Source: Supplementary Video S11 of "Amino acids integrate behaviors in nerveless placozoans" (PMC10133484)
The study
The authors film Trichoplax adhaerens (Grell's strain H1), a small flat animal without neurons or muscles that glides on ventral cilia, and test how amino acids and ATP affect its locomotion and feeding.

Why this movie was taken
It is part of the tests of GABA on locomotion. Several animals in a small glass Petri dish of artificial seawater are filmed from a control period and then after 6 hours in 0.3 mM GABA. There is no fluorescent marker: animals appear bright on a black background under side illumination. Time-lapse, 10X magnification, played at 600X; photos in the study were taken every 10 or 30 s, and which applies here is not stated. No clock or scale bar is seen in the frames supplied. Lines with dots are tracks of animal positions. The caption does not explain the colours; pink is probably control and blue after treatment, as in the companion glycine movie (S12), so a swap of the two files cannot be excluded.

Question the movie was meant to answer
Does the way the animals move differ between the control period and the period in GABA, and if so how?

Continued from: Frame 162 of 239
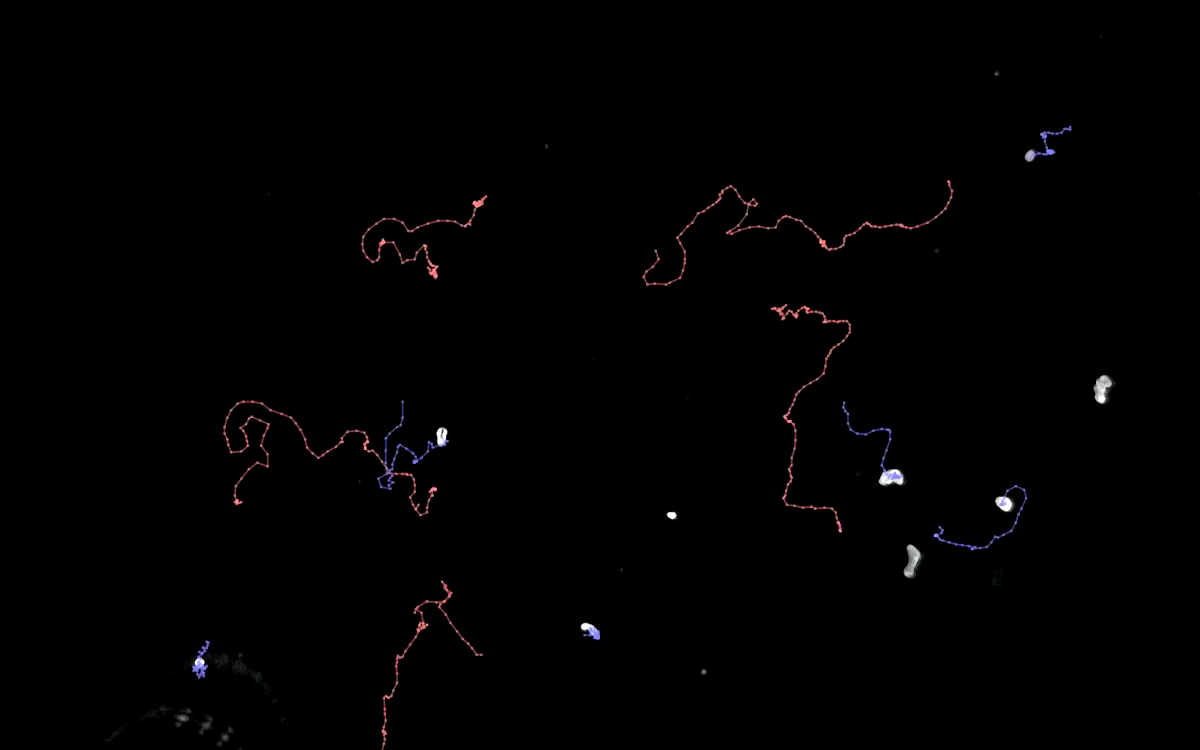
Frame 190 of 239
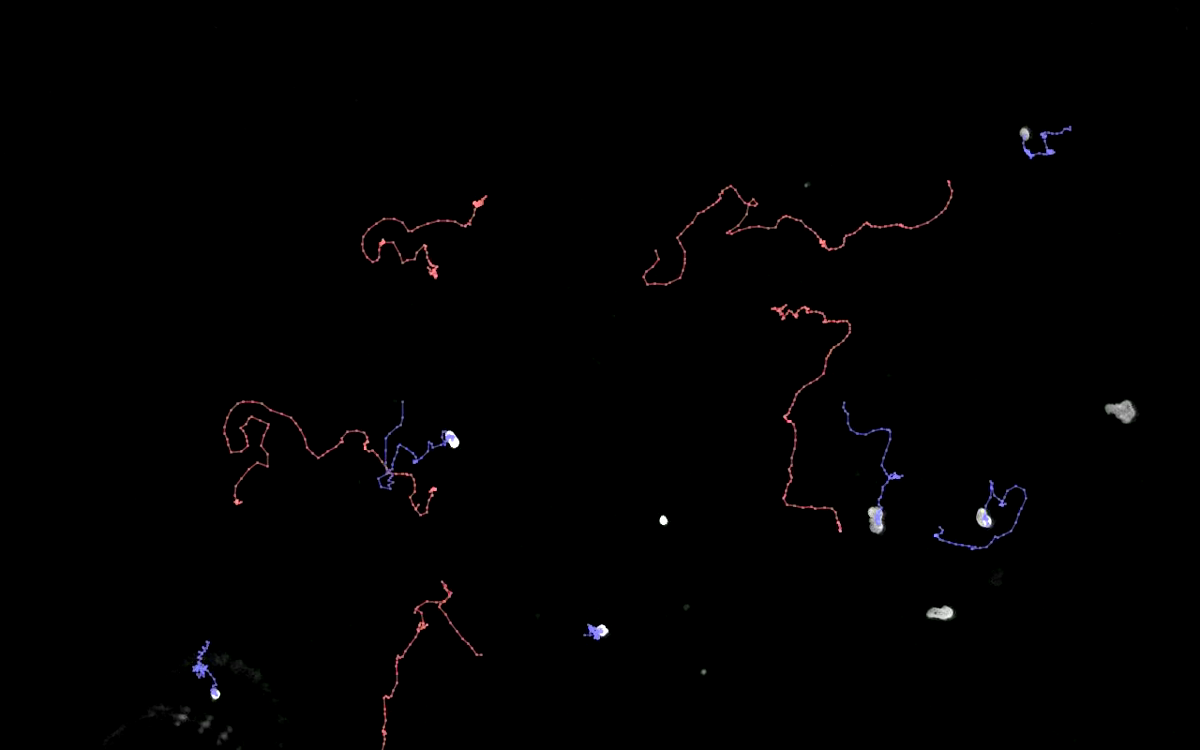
Over this interval in GABA the animals reshape more than they travel: most manage only brief runs of a body length or two before stalling. The formerly C-shaped animal stretches along a new heading, gathers at the far end and then mostly stays there, ending longer and paler. The animal in the hook makes a short zigzag inside its own arc and settles. The far-right animal forks, rounds up brightly, then broadens and pales, with little net movement. Its contractile cells probably keep working while its cilia rarely sustain one heading.

The untracked neighbour glides away while still pale and brightens only later, so brightness need not recover before propulsion. The small lower-left animal breaks out of its shuffling, runs briefly and stops, so it can still regain propulsion; whether its cilia beat or were arrested in between cannot be seen.

This hints at less persistent gliding than in control, but the GABA record is still shorter and animals are few. Time in the dish is a weaker explanation than it seems, since untreated animals left 12 hours on clean glass in a companion film glide faster, not slower.

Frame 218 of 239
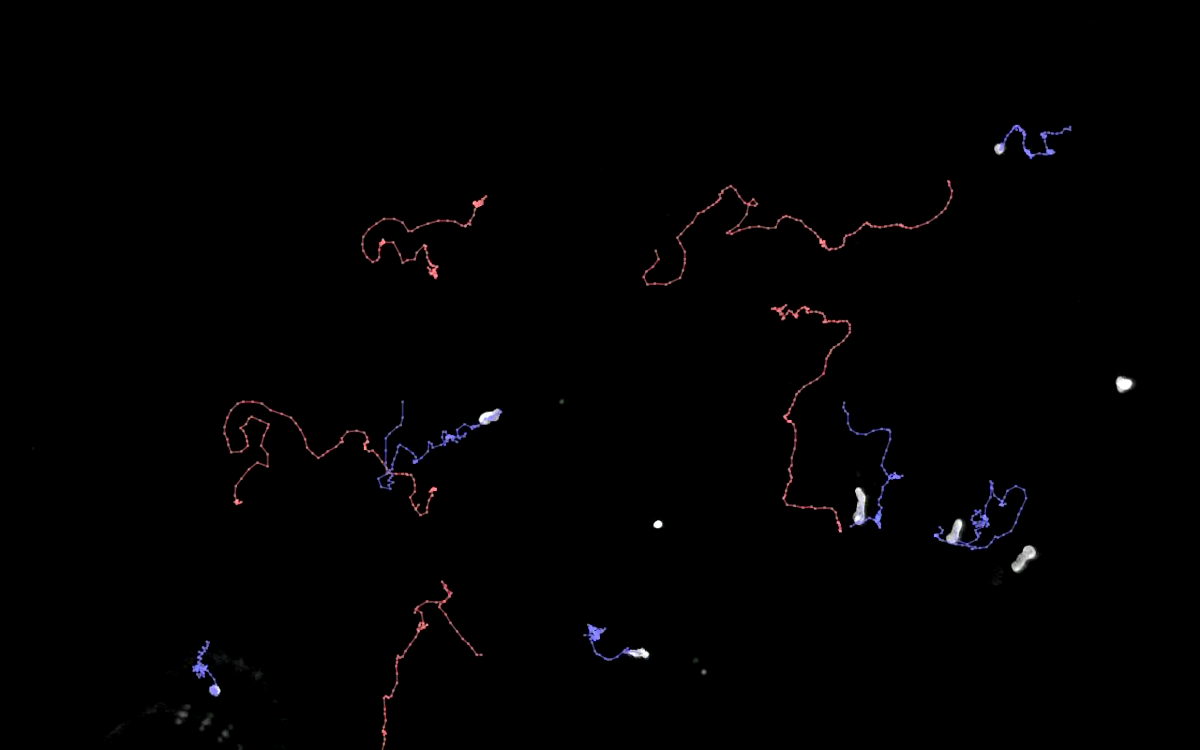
Stalls in GABA prove reversible, and one animal shows that long runs are still possible. The untracked animal that had glided off pale brightens and runs about three body lengths in a turning path, then stops and becomes paler and longer. The lower central animal, which had only reshaped in place, stretches out of its cluster and glides a smooth arc of a few body lengths. The left-of-centre animal advances two body lengths or so in short steps before slowing, and the upper-right one makes a short arching run. The formerly C-shaped animal narrows and brightens, moves crosswise, gathers, then lengthens onto a third heading. The animal in the hook shuffles for most of the interval before leaving as a paler strip toward its old path. In each case regions of cilia probably come to pull in a common direction, whether after disagreement or after arrest.

The far-right animal changes most in shape and little in position. The small lower-left animal stays put.

The GABA record is now nearly as long as the control's, if frame intervals match, and its tracks still look shorter and more clustered. That suggests less persistent travel, but different individuals or local conditions could also explain it.

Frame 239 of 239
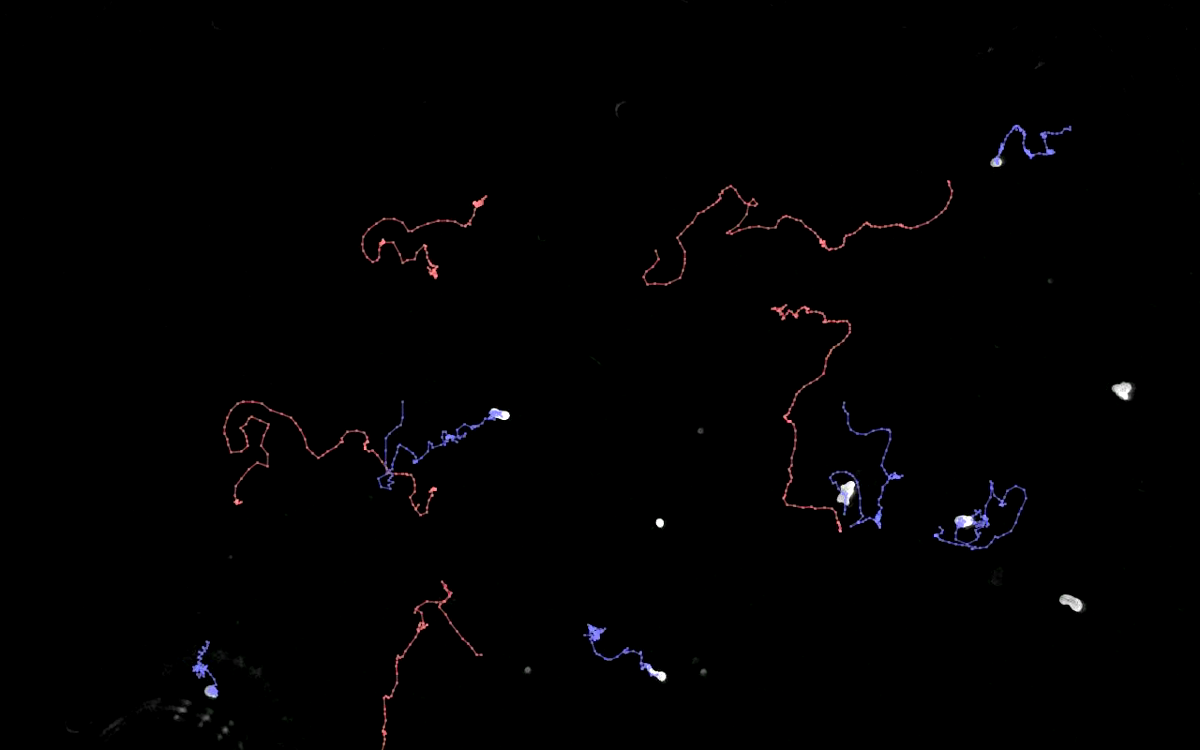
The movie ends with *Trichoplax* in GABA still able to glide, turn and reshape, but rarely turning gliding into long displacement. The formerly C-shaped animal runs smoothly, arches over and returns close to its starting place, where it gathers, stretches and gathers again. Its cilia thus sustain drive while their net direction reverses. The animal in the hook rounds up and swings crosswise almost in place, so my reading that it was leaving was premature. The far-right animal cycles between lobed, round and elongated, probably as its contractile cells and competing ciliary regions pull without a net heading. The lower central animal makes a short zigzag; the left-of-centre animal stalls.

The two records are now similar in length, if frame intervals match. Over 20 frames a tracked animal typically shifts 0.6–1.5 body lengths in GABA against 1.3–3.4 in control, because it moves less of the time and along more bent paths. The larger GABA animals also fall short, so body size alone does not explain this. GABA-B-like receptors could lower the persistence of ciliary coordination or lengthen pauses, but an untracked neighbour still glides off, and few animals and chance remain unexcluded.

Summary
*Trichoplax* travels when the cilia of its ventral epithelium agree on a direction, and reshapes when contractile epithelial cells, or disagreeing regions of cilia, pull on the joined sheet; these causes are inferred, as no cells are resolved. Times are frame numbers because the photo interval is unknown.

In control (to frame 120), individuals switched separately between gliding, turning and pausing. Some pauses came with a broad, pale body, probably flattened (frames 1–12 and 36–60), others with a compact disc (frame 72); both were reversible. Ends often turned first, with the rest following (frames 36, 115–117), and one animal swapped front and rear (frames 105–111). By frame 120 most tracked animals had travelled many body lengths, although the upper-left one had stalled repeatedly.

After the cut to six hours in GABA (frame 121), animals still glided, turned and reshaped. One held a long arc by frame 162, but brief runs and stalls dominated by frame 190. Some stalled animals moved off again by frame 218, and an untracked one ran about three body lengths; clustered or looping tracks remained at frame 239.

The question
Yes for what is seen, not for its cause. In GABA, tracked animals travel less persistently. Over 20 frames they typically shift 0.6–1.5 body lengths against 1.3–3.4 in control, with no overlap in absolute distance (six and five animals). Average speed is about 40% lower, they move less of the time, and their paths are less straight. The larger GABA animals fall short too, although their fastest runs come close to control. Gliding, steering and shape change all persist (frames 127–162), so GABA does not abolish ciliary propulsion.

Companion films help. Untreated animals sped up after 12 hours on glass, so time in the dish should not slow them, and glycine did not reduce speed. However, on a food film animals in GABA are described as moving quickly and barely feeding, so the slowing seen here may depend on conditions. Animals are few, individuals cannot be matched across the cut, equal frame intervals are assumed, and no untreated six-hour dish is shown. The movie cannot establish that GABA is the cause or which receptor acts.

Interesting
1. Shape and propulsion can recover separately. Two flattened animals halved their area and brightened before leaving (frames 1–16), while another in GABA glided off still pale (frames 182–190). Contraction and ciliary coordination may be controlled separately. Fairly sure of the dissociation, unsure of the mechanism; image cilia and cell outlines together, then inhibit myosin.

2. The leading end can change. The large animal doubled back without pivoting its whole body (frame 49), and another gathered at its former tail (frame 111). Polarity may be a temporary agreement among cilia. Moderately sure; map ciliary beat direction across turns in animals cut to different sizes.

3. In GABA, stalled animals kept reshaping and later moved (frames 190–218). GABA might reduce agreement between cilia, or prolong pauses in which cilia are arrested, as they are during feeding [PMC4558020]. This is a guess, since weaker beating or stronger adhesion could look similar. Measure beat frequency and direction at several doses, with washout, GABA-B blockers and time-matched untreated dishes.

